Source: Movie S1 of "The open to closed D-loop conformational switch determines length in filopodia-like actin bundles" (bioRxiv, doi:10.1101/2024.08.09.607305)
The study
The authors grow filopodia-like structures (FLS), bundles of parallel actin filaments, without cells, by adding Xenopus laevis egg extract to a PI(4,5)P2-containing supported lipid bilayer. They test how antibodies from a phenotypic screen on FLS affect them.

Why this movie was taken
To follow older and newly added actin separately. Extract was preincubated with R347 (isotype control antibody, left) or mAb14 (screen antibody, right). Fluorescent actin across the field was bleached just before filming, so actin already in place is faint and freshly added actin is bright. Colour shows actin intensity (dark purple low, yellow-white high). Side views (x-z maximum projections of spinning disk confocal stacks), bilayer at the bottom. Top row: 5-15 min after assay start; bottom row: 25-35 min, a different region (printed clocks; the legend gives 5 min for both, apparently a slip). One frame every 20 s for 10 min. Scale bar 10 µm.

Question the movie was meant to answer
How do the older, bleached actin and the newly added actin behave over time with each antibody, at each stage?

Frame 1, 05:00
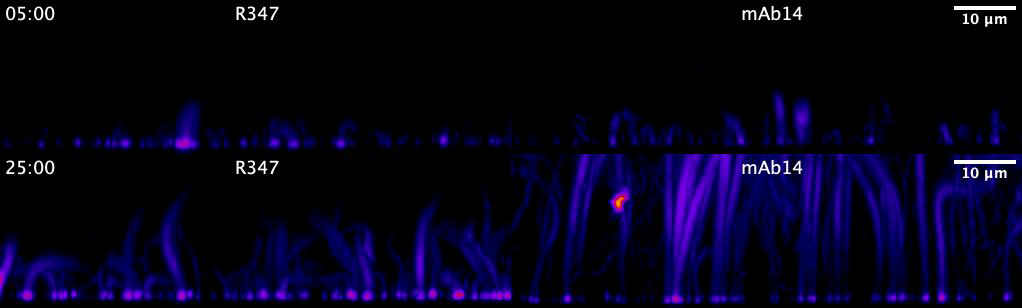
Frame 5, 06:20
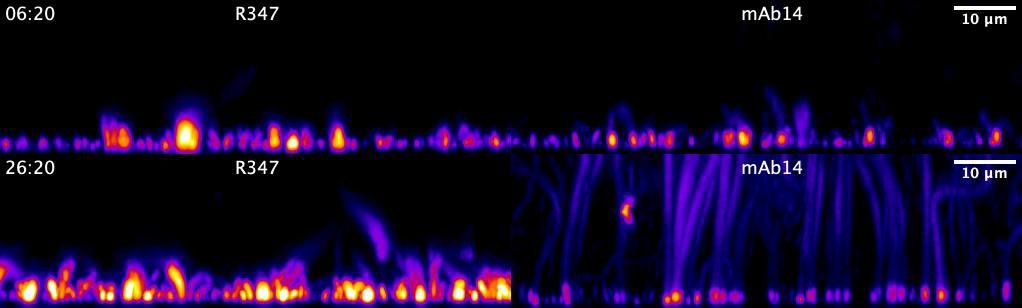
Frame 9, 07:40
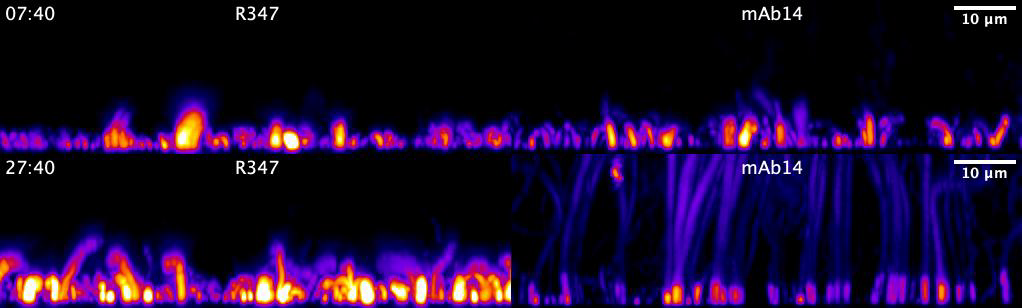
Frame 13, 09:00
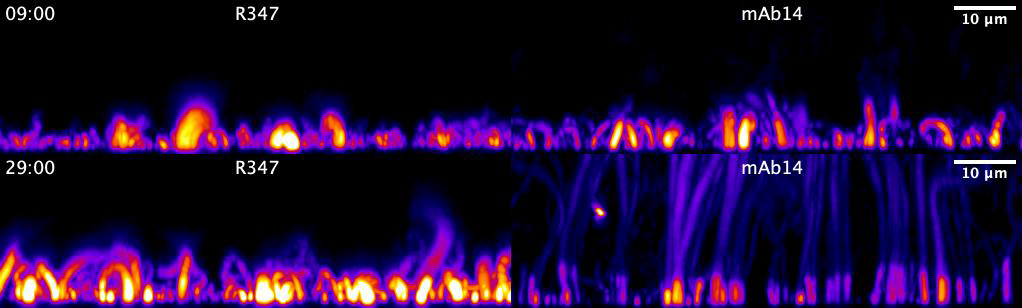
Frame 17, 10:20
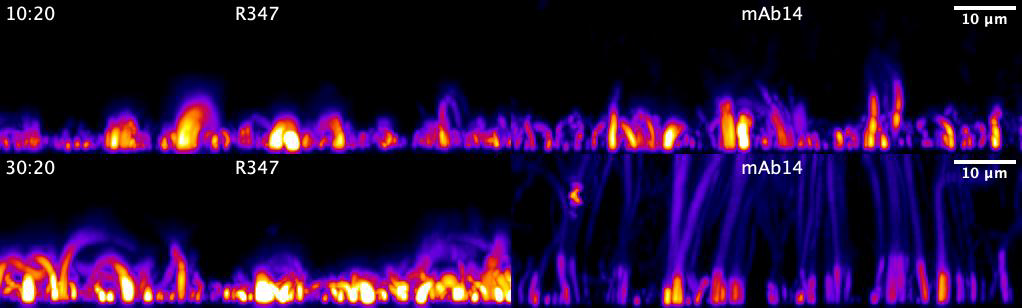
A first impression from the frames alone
Control bundles do not return to their pre-recording form after bleaching. Seen: at 25:00 several faint shafts stand about 10-17 µm tall. They fall over or vanish within about a minute, and at 34:00-35:00 most bright actin lies in low arches despite continuously bright bases. A population in steady state should look similar at the start and end of ten minutes. Inference: the bleaching light may have damaged or severed the old filaments or disturbed crosslinking, so part of the fast control loss may be light-induced. mAb14 shafts survive the same type of treatment, so the antibody effect could partly be protection against that damage. Ageing of the extract or changing flow could also explain it.

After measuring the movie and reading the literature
Control actin bundles fall, regrow, fall again
In one of two control fields the tall bleached actin bundles tilt and fade soon after bleaching and the field ends lower, but actin added afterwards regrows to about 10 µm and falls too, so turnover and swaying are the likelier cause, although damage by the bleaching light was never directly tested.

The deciding test, an unbleached control filmed at the same age and interval, cannot be made from this paper's movies, so the cause remains untested.

Filopodia-like bundles grow from a membrane in frog egg extract; their fluorescence was bleached and old and new actin followed. The first reader saw that an older control field ended lower than it began and suspected damage by the bleaching light.

The endpoint difference is real here. Faint tall shafts at 25:00 give way to low arches at 34:00-35:00, and the authors' images before bleaching and at 35 min agree (by eye). There is also an early burst, which favours the reader: 6 of 9 windows lost at least 3 µm in the first 80 s, against 14 of 68 window-blocks later. Dim shafts cross a threshold more easily, so the excess is probably inflated. The second control field shows none (0 of 3).

'Do not return' is too strong. Occupancy at 10-14 µm goes 0.20, 0.07, about 0.5, then 0.18. Actin added after the bleach reached at least 8 µm in 9 windows, and all 9 later dropped at least 3 µm; 5 of 10 did so in the second control field and 0 of 6 with mAb14. The measure is imperfect, since stabilised mAb6 bundles give 5 of 12. One traced window fell from 10.5 to 6.8 µm in a minute. So control actin that never received the pulse also falls. Old shafts are partly masked rather than gone: the authors' narrower strip still marks one several minutes later.

The first movement is a shift of upper shafts above fixed bases, absent at 8-11 µm in the second control field and with mAb14. Flow or drag is my inference. One bleached young control structure survived and grew.

Against my reading, besides the burst: the upper pattern changes faster at first than later, and the tallest structures are lower at 35 min than before bleaching in both control fields, slightly in the second.

Snapshots without a bleach pulse include low loops and upright brushes, and earlier work reports erratic growth and shrinkage of these bundles, imaged without labelled actin. The paper reports loss of bleached control actin and prints both fields before and after; I saw no photodamage control in the passages read. Light can alter actin in cells. I put turnover with sway at about 65% and light damage at about 18%.

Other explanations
Light damage to old filaments or crosslinks by the bleach pulse (TIRF laser, 100%, three repetitions): about 18%. FOR: the early burst in S1 (6/9 against 14/68); light and reactive oxygen species alter actin in cells. AGAINST: no early burst in S2 R347 (0 of 3); unpulsed actin also falls; one young R347 structure survived. mAb survival does not discriminate, because those antibodies could protect against either route. Untested: no dose series or scavenger found. 

Extract ageing or monomer depletion: about 8%. FOR: late S1 drop, slightly lower T=35 in both fields. AGAINST: S2 movie occupancy at the same age stays high. 

Cumulative imaging light (26 µm stack at 0.5 µm steps every 20 s): about 4%. AGAINST: S2 R347 and the young fields keep or gain height. 

Projection or threshold effect as the full cause: about 5%. Dim shafts are masked by bright new actin and cross the threshold easily, which inflates the early burst; but the before/after pictures still differ.

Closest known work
PMC11668490 (passages opened), nearest: published version of the same study. Same: R347 bleached actin disassembles and antibody-treated actin persists. Differs: the passages read do not discuss the unequal before/after state or light damage. 

PMC7980258 (passages opened): FLS at steady state alternate erratically between growth and shrinkage. Same: bundle height is transient. Differs: utrophin probe used to prevent bleaching, no whole-field bleach. 

PMC9538341 (passages opened): review of light and reactive oxygen species altering actin, mostly in cells. Differs: not bundles in extract. 

PMC10949937 and PMC9068697 (abstract openings only): cofilin with fascin bundles or filopodia; different questions. 

Left as new: only the count of an early height loss in 1 of 2 control fields, too little for a claim.

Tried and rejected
My first submission said S2 ends close to its starting form; pictures at equal crop scale show its tallest shafts somewhat lower at T=35, so this is withdrawn. Low-threshold column tops: S1 median rises 6.6 to 8.2 µm, inflated by blur. Ridge counts at 9-12 µm: noisy. Lateral shifts from the third interval on in S1: correlations 0.28-0.51 at the third, then a detached bundle enters the band. Matching early and late losses at thresholds 25-60: bleached shafts are too dim, 2/2 windows or none eligible early. Detached bright bundles (26:00, 33:00) were not used as proof of severing because their origin is not seen. Repeated frames: none. Figure pixels were not available to scripts, so figure heights are by eye. Three searches for light-induced actin breakage found no study of labelled bundles in extract; that is not proof of absence.

